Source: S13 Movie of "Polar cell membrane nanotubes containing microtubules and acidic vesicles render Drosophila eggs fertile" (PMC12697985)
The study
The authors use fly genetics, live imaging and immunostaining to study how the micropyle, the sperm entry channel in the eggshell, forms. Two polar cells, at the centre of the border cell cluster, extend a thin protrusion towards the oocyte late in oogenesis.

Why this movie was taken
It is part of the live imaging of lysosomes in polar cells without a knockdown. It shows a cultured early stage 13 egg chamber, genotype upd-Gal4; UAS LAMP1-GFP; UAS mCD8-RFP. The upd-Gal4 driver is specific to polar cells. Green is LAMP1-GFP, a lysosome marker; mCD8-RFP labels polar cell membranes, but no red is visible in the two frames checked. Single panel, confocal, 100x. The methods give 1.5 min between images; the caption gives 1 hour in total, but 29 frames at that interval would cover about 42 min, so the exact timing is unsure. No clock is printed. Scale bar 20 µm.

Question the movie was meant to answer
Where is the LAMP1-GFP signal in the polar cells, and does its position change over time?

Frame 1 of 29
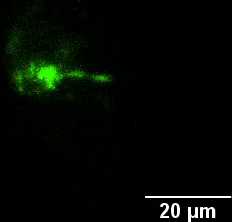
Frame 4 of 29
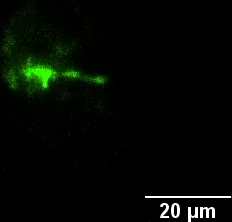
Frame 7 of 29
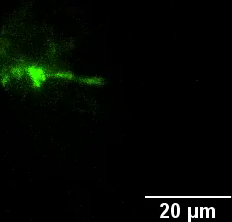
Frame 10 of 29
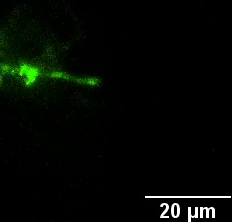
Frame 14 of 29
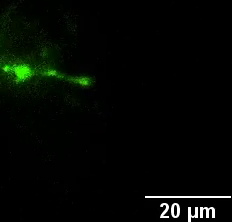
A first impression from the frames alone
Lysosomes occupy the process to near its visible tip and remain there while the body pool stays the largest. Seen: LAMP1-GFP is already in the process in frame 1 and persists at its far end in every frame. No packet is visibly followed out of the bodies. The notes, using the wider view, put the end of the membrane marker within about 0.5 µm of the farthest LAMP1-GFP. Inference: the distal pool was loaded before the recording and is retained or locally exchanged, not built by visible export during this movie. A retained degradative pool inside the forming channel could later serve process withdrawal, self-degradation or secretion toward the channel wall. This marker tests none of these.

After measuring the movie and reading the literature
Lysosome marker already sits at nanotube tip
In one fly egg chamber a lysosome marker reaches the tip of the polar cell's thin process in all 29 frames, as the authors already report, but in the one older process where the tip could be checked the clear marker stops well short of it.

Retention, exchange, acidity and surface exposure cannot be tested on these files, and the one independent movie with a membrane marker does not repeat tip occupancy (0 of 1). The claim is therefore limited to one egg chamber.

Polar cells send a thin process into the forming micropyle, and the source paper argues that lysosomes carried along it help open the vitelline layer. The first reader noted that LAMP1-GFP is at the far end from frame 1 and stays. This is confirmed in 29 of 29 frames. S12 is the same recording with membrane and DIC channels; with it, the LAMP1 and mCD8 ends coincide within about half a micrometre. No packet was seen travelling from body to tip, although fast packets would be missed.

Preloading is sound: the signal is there at the start. Simple retention is untested. Distal GFP relative to membrane rises once, from about 1.1 to 1.7-1.8, then settles near 1.4, while the middle ratio is flat to frame 16. This argues against focus or uniform bleaching. But the green rise is about 20% in S13 and only about 8% in S12, the early part of the ratio change is a fall in distal red, and distal green ends below its start. A local gain is plausible, not established, and its source is unknown. At frames 17-21 the tip bulb spreads backwards. Most visible leftward motion is drift: the tip keeps its place in the funnel until about frame 21 while the body recedes, and the process lengthens from 13.8 to 17.1 µm.

In late stage 13 S14 the membrane marker continues about 7-9 µm past the last clear LAMP1 in frames 15-36, although its caption places puncta in the tip. Fainter green lies nearer the tip early on, so this absence is detection-limited. S16 shows LAMP1 entering the proximal process and S18, with JNK signalling blocked, shows it largely in the body, in line with Fig 9; their measured reaches touch and n is 1 each.

The paper already contains the main point. Its Discussion says LAMP1-GFP accumulates near the tip, some vesicles move back and forth, and lack of fading argues against active exocytosis. Fig 8 C2 shows the loaded process at 0 min. Its Results describe movement toward the apical side, which S13 alone does not demonstrate. Release at the channel is also the authors' idea, and lysosomal machinery acting outward is known in stretch follicle cells (PMC6613820).

What is left is a set of measurements from single chambers. Bleaching the tip, and following one chamber from stage 12 to 14, would decide.

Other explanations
(a) Continuous two-way exchange with the body, too fine or fast to see at nominal 1.5 min: about 25%. For: authors report back-and-forth movement; one backward spread at frames 17-21. Against: 0 packets followed through the whole process, which is weak because fast packets would be missed.
(b) Mainly LAMP1-GFP in the plasma membrane or diffuse: about 15%. For: rod-like signal ending exactly where mCD8 ends. Against: G/R differs along the process and changes with time; in S14 mCD8 continues past the last clear LAMP1.
(c) Bleed-through or display artefact as the cause of the tip signal: under 5%. S14 shows red without clear green; in S12 distal green and red diverge. Display scaling could still affect the size of the rise, since S12 and S13 disagree on it.
(d) Drift or focus: explains most of the leftward motion and may explain the joint fall after frame 21; not the earlier divergence of the channels.

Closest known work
Nearest opened: PMC12697985 (source). Same movie; already reports LAMP1 accumulation near the tip without fading, and a lysosomal role in opening the vitelline layer. Left as new: only measurements, namely GFP and membrane ends coinciding, a one-off rise and fall of distal G/R, the tip holding its place in the funnel, and the S14 shortfall.
PMC6613820 (opened): stretch follicle cells use plasma-membrane V-ATPase and released cathepsins to destroy nurse cells. Same ovary, lysosomal machinery acting outward; different cells, no long process, and V-ATPase pattern distinct from LAMP1.
PMC9452499 (not opened, abstract): bidirectional lysosome transport through ARL8 effectors; not polar cells.
PMC13325970 (not opened, abstract): lysosome transfer through osteocyte nanotubes; transfer between cells rather than a closed process.

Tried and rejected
Leftward motion as retraction: mostly drift, the funnel moves with the tip. Red in S13 as membrane: mainly display colour. Export packets in tip-aligned kymographs: 0 noticed; a similar plot does show the S14 punctum and the frame 17-21 redistribution, so slow bright packets would be visible, fast or faint ones not.
Results against my reading: S12 green gives a smaller distal rise (about 8%) than S13 (about 20%); distal red alone falls in frames 1-6; distal green ends 15-20% below its start, contrary to no fading in a strict sense, though red falls more.
S14: the distance from red tip to clear green is 6.6-11.5 µm in frames 1-9 and 3.8-8.0 µm in frames 10-14, with an unstable red end in several of those; the kymograph shows faint green nearer the tip in early frames. S15 at a low threshold also reaches farther than at a high one. Absence there is detection-limited.
S16 versus S18 reach ahead of the body centre: 8.9-13.2 µm against 5.1-9.1 µm, except 16-17 µm in S18 frames 4-6, probably background; the ranges touch, and n is 1 each, so the contrast rests on the images and Fig 9.

